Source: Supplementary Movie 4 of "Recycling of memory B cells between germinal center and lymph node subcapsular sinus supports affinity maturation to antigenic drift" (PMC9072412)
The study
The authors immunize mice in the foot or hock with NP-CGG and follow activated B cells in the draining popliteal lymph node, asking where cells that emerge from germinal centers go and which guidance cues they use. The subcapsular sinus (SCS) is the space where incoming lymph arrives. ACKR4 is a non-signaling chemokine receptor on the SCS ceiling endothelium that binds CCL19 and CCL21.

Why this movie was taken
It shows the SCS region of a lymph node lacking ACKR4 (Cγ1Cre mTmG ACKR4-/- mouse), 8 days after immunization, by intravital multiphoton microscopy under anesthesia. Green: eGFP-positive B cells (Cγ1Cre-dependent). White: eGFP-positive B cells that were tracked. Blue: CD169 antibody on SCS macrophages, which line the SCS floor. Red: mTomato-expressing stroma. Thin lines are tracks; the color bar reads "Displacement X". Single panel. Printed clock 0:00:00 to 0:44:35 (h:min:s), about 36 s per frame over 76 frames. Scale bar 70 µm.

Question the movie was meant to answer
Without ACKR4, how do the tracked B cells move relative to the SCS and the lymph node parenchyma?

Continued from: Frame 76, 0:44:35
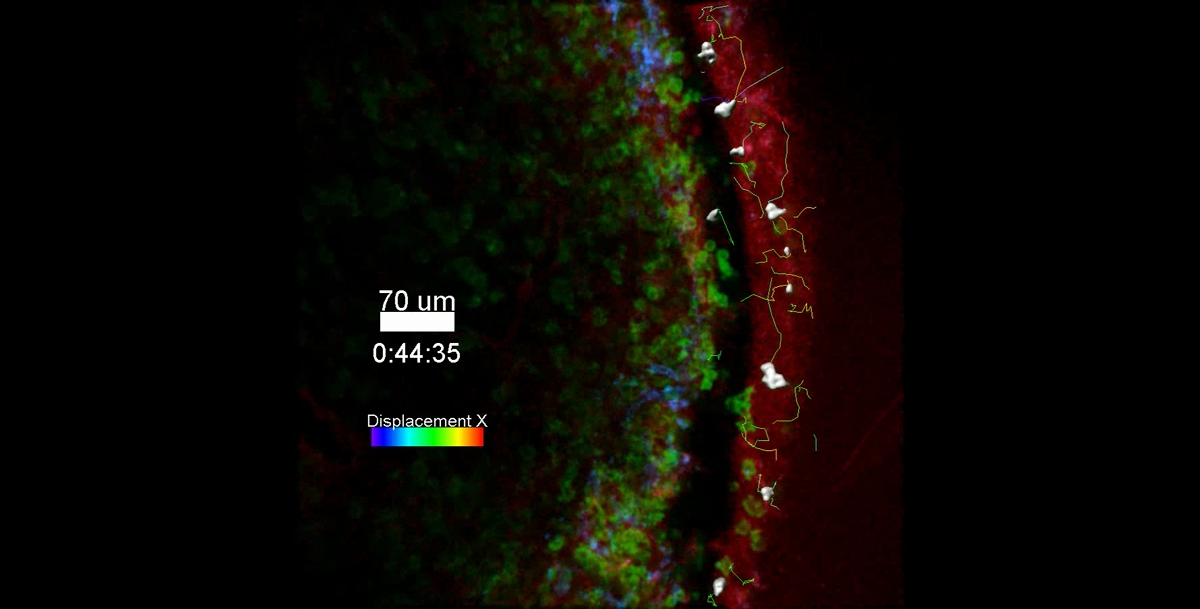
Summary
The subcapsular sinus carries lymph between an endothelial ceiling and a floor of CD169-positive macrophages. ACKR4 normally scavenges CCL19 and CCL21; in other work its loss swamps CCL21 gradients in the node and delays dendritic cell exit from the sinus [PMC5602158]. Here, without ACKR4, eGFP-positive B cells remained motile in the sinus but mostly stayed near the ceiling. At 0:00:00 most tracked cells lay on or near it. By 0:05:57 some had crawled along it in opposite directions, at up to about 10 µm/min, which favours active migration over passive transport, and one had crossed most of the lumen. Further inward excursions followed, with several reversals (0:11:53-0:23:47). Some cells gathered at the floor at 0:27:56, and shortly after 0:30 two tracks ended on CD169-positive material. The remaining group dispersed by 0:36:51, with one cell meeting the ceiling again. Another cell reached the floor's lumenal edge before 0:42:12. At 0:44:35 most tracked cells were still on the ceiling or its lumenal edge. The sinus was nearly still until about 0:24; afterwards both walls shifted roughly 50 µm inward across the field, probably through a change in imaged depth, so later distances and Displacement X are approximate.

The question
Without ACKR4, the tracked B cells crawl along the ceiling, make reversible excursions across the lumen, and occasionally touch the floor; none visibly crosses the CD169-positive layer into the parenchyma. The movie answers partly. It shows crawling and excursions clearly at 0:05:57, 0:11:53 and 0:27:56. Absence of entry is weaker: tracked surfaces never pass one straight line that runs along or through much of the floor (the cut edge at 0:36:51), and eGFP cells crowd behind it. Tracks lost at the floor near 0:24:20, 0:30:30 and 0:39:50 leave unseen entry possible. The movie does not show the cause, because chemokine is not seen and it contains no ACKR4-sufficient comparison. In the paper's Supplementary Movie 2, from ACKR4-sufficient nodes, a tracked cell does move from the sinus through the CD169-positive layer toward the germinal center within about 25 minutes, but cells there were chosen for recycling, so frequencies cannot be compared. A flattened gradient is the likeliest reading: activated T cells also wander in the sinus without chemokine signals but need them to leave [PMC7048855]. Poor adhesion or a barrier at the floor would look similar. The mouse lacks ACKR4 everywhere, and modelling suggests excess chemokine arriving from skin could flatten the gradient [PMC5602158].

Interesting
1. B cells gathered where the lower CD169-positive band is about half as bright (0:27:56), yet the two that went furthest ended on the macrophages flanking it. The thin stretch may be only a gathering place; activated T cells enter through preformed pores in the floor's basement membrane [PMC7048855]. Confidence is low, because uneven labelling or imaging depth could make the band look thin. Test: photoconvert sinus B cells, image the floor in 3D with endothelial and basement membrane markers, and see whether thinning the macrophages increases entry.

2. Ring-shaped eGFP-positive cells line the lower ceiling at 0:44:35. Unscavenged chemokine may hold cells there. Their presence is clear, but accumulation is not: similar rings already show there by 0:05:57, tracking surfaces hide others, and the imaged plane changes. Test: drift-corrected counts and dwell times in ACKR4-sufficient and deficient nodes, with CCR7 or integrin blockade.

3. CD169 signal also dots the ceiling, clearly at 0:00:00 and 0:11:53. By 0:23:47 it had fallen by about a third, while the brightest floor signal fell less than 10%, so uniform bleaching alone does not explain it. It could be macrophages, shed macrophage membrane or stray antibody. Confidence in its identity is low. Test: an isotype control and a genetic macrophage reporter, with high-resolution imaging of the ceiling.

